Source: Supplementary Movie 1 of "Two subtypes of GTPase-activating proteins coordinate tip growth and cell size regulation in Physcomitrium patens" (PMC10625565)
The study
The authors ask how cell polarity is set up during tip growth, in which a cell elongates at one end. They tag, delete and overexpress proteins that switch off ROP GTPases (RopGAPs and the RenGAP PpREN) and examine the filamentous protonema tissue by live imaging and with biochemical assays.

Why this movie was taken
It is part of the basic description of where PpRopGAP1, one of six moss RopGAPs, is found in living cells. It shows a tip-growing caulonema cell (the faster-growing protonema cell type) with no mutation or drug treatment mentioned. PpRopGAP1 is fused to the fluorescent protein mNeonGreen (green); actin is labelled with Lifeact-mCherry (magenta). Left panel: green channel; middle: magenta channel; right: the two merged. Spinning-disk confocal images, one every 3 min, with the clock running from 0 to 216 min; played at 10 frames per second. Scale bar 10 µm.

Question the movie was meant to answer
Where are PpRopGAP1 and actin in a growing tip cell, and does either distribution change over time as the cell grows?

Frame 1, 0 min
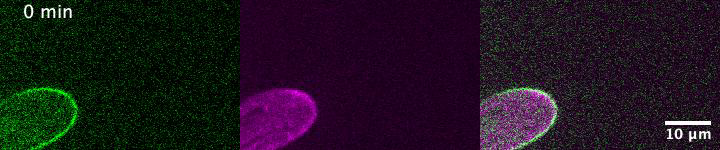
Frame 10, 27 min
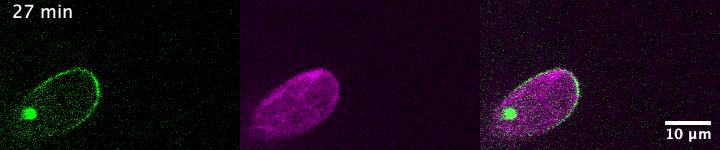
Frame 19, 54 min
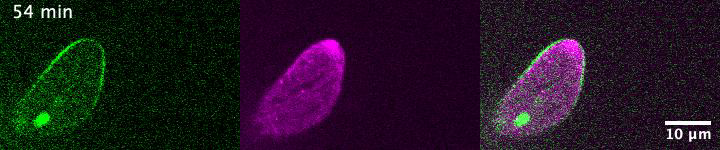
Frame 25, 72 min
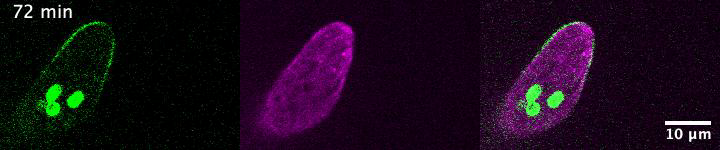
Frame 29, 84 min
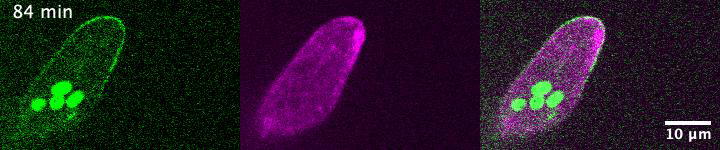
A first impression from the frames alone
PpRopGAP1 slowly empties from and refills the growing point, over tens of minutes, within a persistent dome domain. Seen: the shoulders stay labelled throughout. Relative to them, the apical line is nearly full to about 30 min, thin from about 45 to 123 min, fuller from 126 to 174 min, thin again from 177 to 198 min, then recovering. Actin caps come and go within minutes, so the two markers change on different time scales. The first thinning starts about 10 min after the first actin cap (33 to 36 min), and the refilling at 126 min comes as actin loosens. Established: RopGAPs switch ROP off at the membrane. Inference: a slow transition between a ring-like and a cap-like RopGAP domain could reflect slow polarity feedback, or dilution by new membrane. A static description as 'apical' would miss it.

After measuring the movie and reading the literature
Moving RopGAP gap near actin at moss tip
In one growing moss cell, the membrane protein PpRopGAP1 has a weak spot that from about 33 min lies near the apical actin cluster, deepens and shallows over tens of minutes and shifts sideways as growth turns; the paper already reports the weak spot, its re-siting and its fluctuation.

What cannot be tested comes first. These movies have no uniform membrane marker and no z-stack, so slight tilt of the tip out of the focal plane cannot be excluded, and no cause is tested.

A moss caulonema cell grows at a dome-shaped tip. PpRopGAP1, which switches off ROP GTPases, lines the dome, and actin gathers beneath it. The first reader saw the RopGAP1 line empty from and refill the extreme apex over tens of minutes while the shoulders stayed labelled.

I traced the membrane in all 73 frames. In this one cell the slow change is real: apex over shoulders is about 0.85 early, 0.41 at 45-78 min, 1.04 at 126-153 and 0.60 at 177-201. It survives removing 16 clipped frames. Part of the 'refilling' is the weak zone moving about 3 µm sideways as growth turns. Depth measured at the moving zone still varies, from 0.33 at 45-78 to 0.65 at 126-153 min, well beyond frame shuffles.

The zone lies within 2 µm of the actin peak in 55 of 73 frames. This link is weaker than a single correlation suggests. It is absent at 0-30 min (4 of 11 frames within 2 µm), and after removing the slow trend the correlation is only 0.21-0.25. Zone and actin share one slow turn; they are not shown to be locked minute by minute. The first reader's contrast of time scales is fair, since apical actin changes faster.

Movie 2, a second tip cell, has an apical dip throughout, but its slow change is one event at 72-92 min; without it the slow variance is not significant (p 0.07). RopGEF4 dips with RopGAP1 (rho 0.38), which argues against a RopGAP-specific ring/cap switch but fits either membrane insertion or optics. Depth does not reliably follow tip speed (rho -0.27, p 0.08-0.20), which counts against simple dilution by growth. In Movie 6 a branch bulge shows no obvious gap by eye.

The paper covers most of this: lower RopGAP1 at the apex, a new low zone beside relocated actin foci when growth turns (Fig. 1a, citing this movie), oscillation in the low zone (Movies 2 and 3), the gap shared by RopGEF4 and ROP4, and its absence in bulges (Supp. Fig. 1d). Fission yeast GAPs cleared from growth poles and REN4 in pollen tubes are related cases.

What is left is a quantitative detail, slow change of gap depth, clear in one cell, a single weak event in another, cause unknown.

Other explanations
1) Focus or tilt: one plane can miss a small axial hole when the tip points out of plane, giving false refilling; it would also affect RopGEF4 together with RopGAP1. For: no z-stack or uniform membrane marker in these movies, and the cell turns. Against: width 4 µm behind the tip stays 9.1-10.6 µm and apical actin-edge sharpness has no matching trend (0.127 at 45-78, 0.144 at 126-153); these detect gross defocus only, not slight tilt. Cannot create the dip, may explain part of the depth change: about 35%.
2) Display scaling, noise, bleaching: black level jumps and 16 clipped frames, but the contrasts and moving-zone depth survive on unclipped frames. As whole explanation about 5%.
3) RopGAP-specific ring/cap switch by slow polarity feedback (first reader): a slow depth component exists, and the paper shows recruitment by active ROP. Against: the apical gap is shared by RopGEF4 and ROP4 (Fig. 1c), and GAP1 and GEF4 co-vary in Movie 2. About 15%.
4) Actin and RopGAP1 on different clocks: supported as description. Apical actin autocorrelation 0.21 at 3 min; RopGAP1 dip 0.58 at 6 min and 0.26 at 18 min. Detrended positions barely correlate (0.21-0.25). They share location over the slow turn rather than minute by minute.

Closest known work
Nearest: PMC10625565 (source, opened): same zone, link to actin foci, re-siting on turning, and fluctuation; left over is only the long time course of depth. PMC6030205 (REN4, opened, passages): a ROP1 antagonist in Arabidopsis pollen tubes whose tip/lateral distribution changes during oscillatory growth; different protein and cell. PMC10370159 (fission yeast, opened, passages): GAPs Rga4/Rga6 depleted from growth poles at least partly by membrane flow; yeast, mechanism tested there and not here. PMC10078680 (review, opened, passages): notes REN4 sits at the apex of non-growing pollen tubes and is displaced laterally in growing ones, and asks whether flow does this. PMC6473103 (moss PpROP1/PpROP-GEF4, opened, passages): dome domain at the extreme apex, no slow emptying in passages read. PMC10813580 (moss ROP4 tags, opened, passages): static apical profiles. PMC3730058: title and abstract only; septin ring sculpted by exocytosis.

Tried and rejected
Clipping as cause: rejected. Pure noise: rejected for Movie 1, including depth at the moving zone. Sideways movement as the whole explanation: rejected by the same test. Depth governed by tip speed: not supported (rho -0.27, p 0.08-0.20). Frame-by-frame coupling of dip and actin position: not supported (detrended rho 0.21-0.25, no link at 0-30 min). Actin leading RopGAP1 by about 10 min: not supported; ratio anticorrelation peaks at zero lag (-0.49), though lags near -12 min reach -0.28. Repeated slow cycles in Movie 2: not supported, one event only. My earlier figures of 'rho 0.84 against a best shift of 0.52' came from excluding the first 12 min and from a narrow shift range; with a wider range the best shift is 0.80. Gross defocus: not supported. First Movie 2 trace failed on text labels and was discarded.

